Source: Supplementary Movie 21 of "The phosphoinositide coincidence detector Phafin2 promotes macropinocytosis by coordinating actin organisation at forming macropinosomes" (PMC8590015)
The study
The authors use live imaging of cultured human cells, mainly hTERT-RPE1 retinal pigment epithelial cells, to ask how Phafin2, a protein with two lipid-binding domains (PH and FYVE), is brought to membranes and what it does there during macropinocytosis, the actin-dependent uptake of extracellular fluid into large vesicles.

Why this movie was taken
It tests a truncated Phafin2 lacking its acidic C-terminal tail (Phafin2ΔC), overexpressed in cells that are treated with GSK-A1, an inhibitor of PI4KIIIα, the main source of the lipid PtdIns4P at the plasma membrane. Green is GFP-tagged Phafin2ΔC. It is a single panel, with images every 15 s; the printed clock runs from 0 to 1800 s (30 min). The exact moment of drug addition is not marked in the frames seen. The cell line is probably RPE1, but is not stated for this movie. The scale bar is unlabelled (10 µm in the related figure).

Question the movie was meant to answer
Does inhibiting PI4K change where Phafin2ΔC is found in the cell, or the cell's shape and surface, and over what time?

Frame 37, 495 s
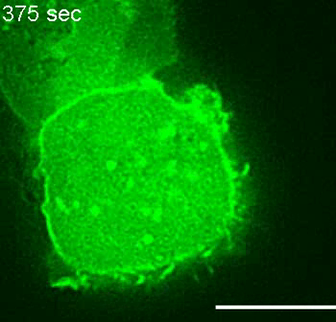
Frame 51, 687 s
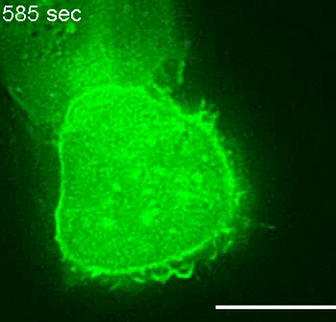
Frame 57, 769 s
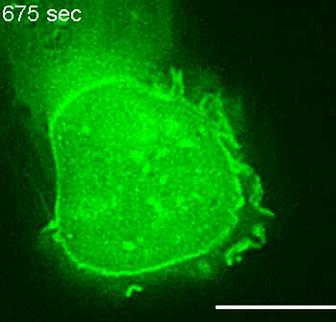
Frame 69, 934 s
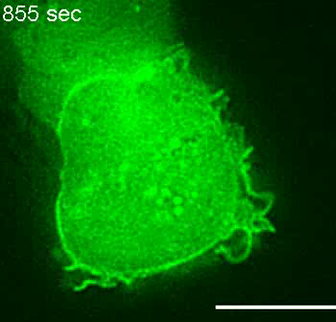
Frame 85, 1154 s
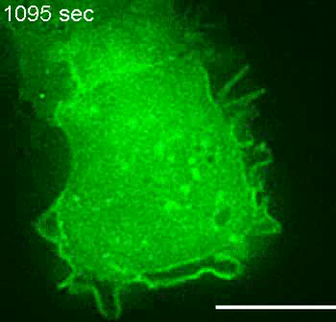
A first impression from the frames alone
Surface behaviour changes minutes before Phafin2ΔC visibly leaves the plasma membrane. On the printed clock, small knobs and short fingers give way to broad veils and curled folds near 600-615 s. The smooth rim is still sharp then and loses contrast on several sides only after about 1005-1095 s. If the bound protein directly causes the blebbing, the two should change together. The lead of about six to eight minutes suggests either a steep dose threshold, with blebbing stopping after a small release, or a direct drug effect through PtdIns(4,5)P2, cortex attachment or tension. The order is seen; the cause is a guess. The published rescue and displacement do not by themselves give this order.

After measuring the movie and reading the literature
One cell stops blebbing before Phafin2ΔC visibly leaves
In the one filmed cell given a lipid-kinase blocker, the surface switched from small knobs to broad moving veils about five minutes after the drug by the movie's clock, six to eight minutes before the main loss of the membrane-bound protein blamed for the blebbing; why is untested.

The cause cannot be decided here: there is one cell, and no vehicle, lipid probe, actin probe or Phafin2-free cell. What can be checked is the order of events.

Phafin2 lacking its acidic tail sits at the plasma membrane and makes cells bleb. The paper adds GSK-A1, which lowers plasma-membrane PtdIns4P, and shows before and after 30 min: label and blebs are gone, taken as evidence that membrane-bound Phafin2 drives blebbing. The movie holds the frames between.

In this cell (1 of 1) the two changes do not coincide. Drug is added between the 285 and 300 s images. Knobs and short fingers persist until about 540 s. Between about 570 and 630 s they give way to folds and veils on the free flank, while the left flank smooths. The fitted roughness step on the free flank is at 615 s (600-660). Rim contrast steps down at 1065 s (left), 1065 s (below) and 1095 s (right), and folds outside the body dim at 1050 s. At 600-1040 s the median contrast is at or above its pre-drug value, within error, in 3 of 3 sectors. Clipping does not account for the delay, and no gross focus jump is seen. The lead is about six to eight minutes.

Several measurements go the other way. On the left, contrast rises after drug to 1.35, then falls to 1.27 before the switch; its lower quartile dips by 750-890 s, and cruder measures put the left fall near 750 s. Fold brightness dips at 450-590 s before recovering, and late rim loss partly reverses on the left. An early, small release is therefore not excluded.

Two readings are about equally likely. The drug may alter lipids, and through them cortex attachment or protrusion, before Phafin2ΔC leaves. Or a small release may cross a steep threshold. A third is that medium or chance switched the surface: an undrugged cell shows veils and blebs within minutes, and a light-recruited cell quietens with Phafin2 still bright. A neighbour's edge changes near 600-690 s, which suits a bath-wide cause without naming it. Flattening could also shift the apparent date of release.

Figs 4 and 7 show end points only, and no order was found in the passages read or eight searches. That weaker cortex attachment favours blebs over flat protrusions is known. What is left as new is the order, in one cell. The paper's light and rapamycin recruitment experiments are untouched by it.

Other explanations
1. Medium/vehicle addition or a spontaneous switch, about 25%. For: no vehicle movie; undrugged cell with veils and blebs within minutes (Movie 20); Movie 24 blebs at 435-660 s dwindle by about 1110 s with recruited Phafin2 bright. Against: knobs steady for 9 min here, then veils to 1800 s; the paper scores about a third of cells blebbing before and none after drug, n=81, without a vehicle arm in that panel.
2. Optical effect on the date of release, about 15%. Flattening lowers rim contrast without release; loss of knobs sharpens the rim and may mask early release. For: single plane; ratio rises in 2 of 3 sectors as knobs vanish. Against: folds outside the body stay bright until about 1050 s, though folded double membrane has its own geometry; no gross focus jump.
3. Clipping: unlikely to create the delay, but it does limit pre-drug baselines.

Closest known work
Nearest, PMC8590015 (opened: passages, Figs 4 and 7): same cell, same drug, both end states. Left as new: only the order of the two changes, in 1 cell. PMC2994655 (opened, passages): weaker membrane-cortex attachment raises blebs at the expense of filopodia and lamellipodia in zebrafish progenitors; same bleb/flat-protrusion balance, no PI4K drug, Phafin2 or timing. Not opened, search openings only: PMC4552846 (inositol-lipid signalling and blebbing, Dictyostelium); PMC4072770 (Arp2/3 inhibition gives amoeboid-like protrusions). Eight searches returned nothing on the time course of GSK-A1 and blebbing; a search aimed at a PI4KA-inhibitor characterisation paper (title from memory) did not return it, so that literature is not excluded.

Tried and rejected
Threshold segmentation merged the cell with its neighbour, replaced by a traced rim. First rim ratios were noisy because protrusions caught the trace, and put the left fall near 750 s; the inner-base version puts the main step at 1065 s. The choice of measure therefore matters for the left flank. The 90th-percentile protrusion length rises near 615 s but fluctuates. Clipping tested as the cause of the lag, not supported. Gross refocus tested by texture, not seen. The Movie 23 ratio is crude, since brightness drops across its title card.

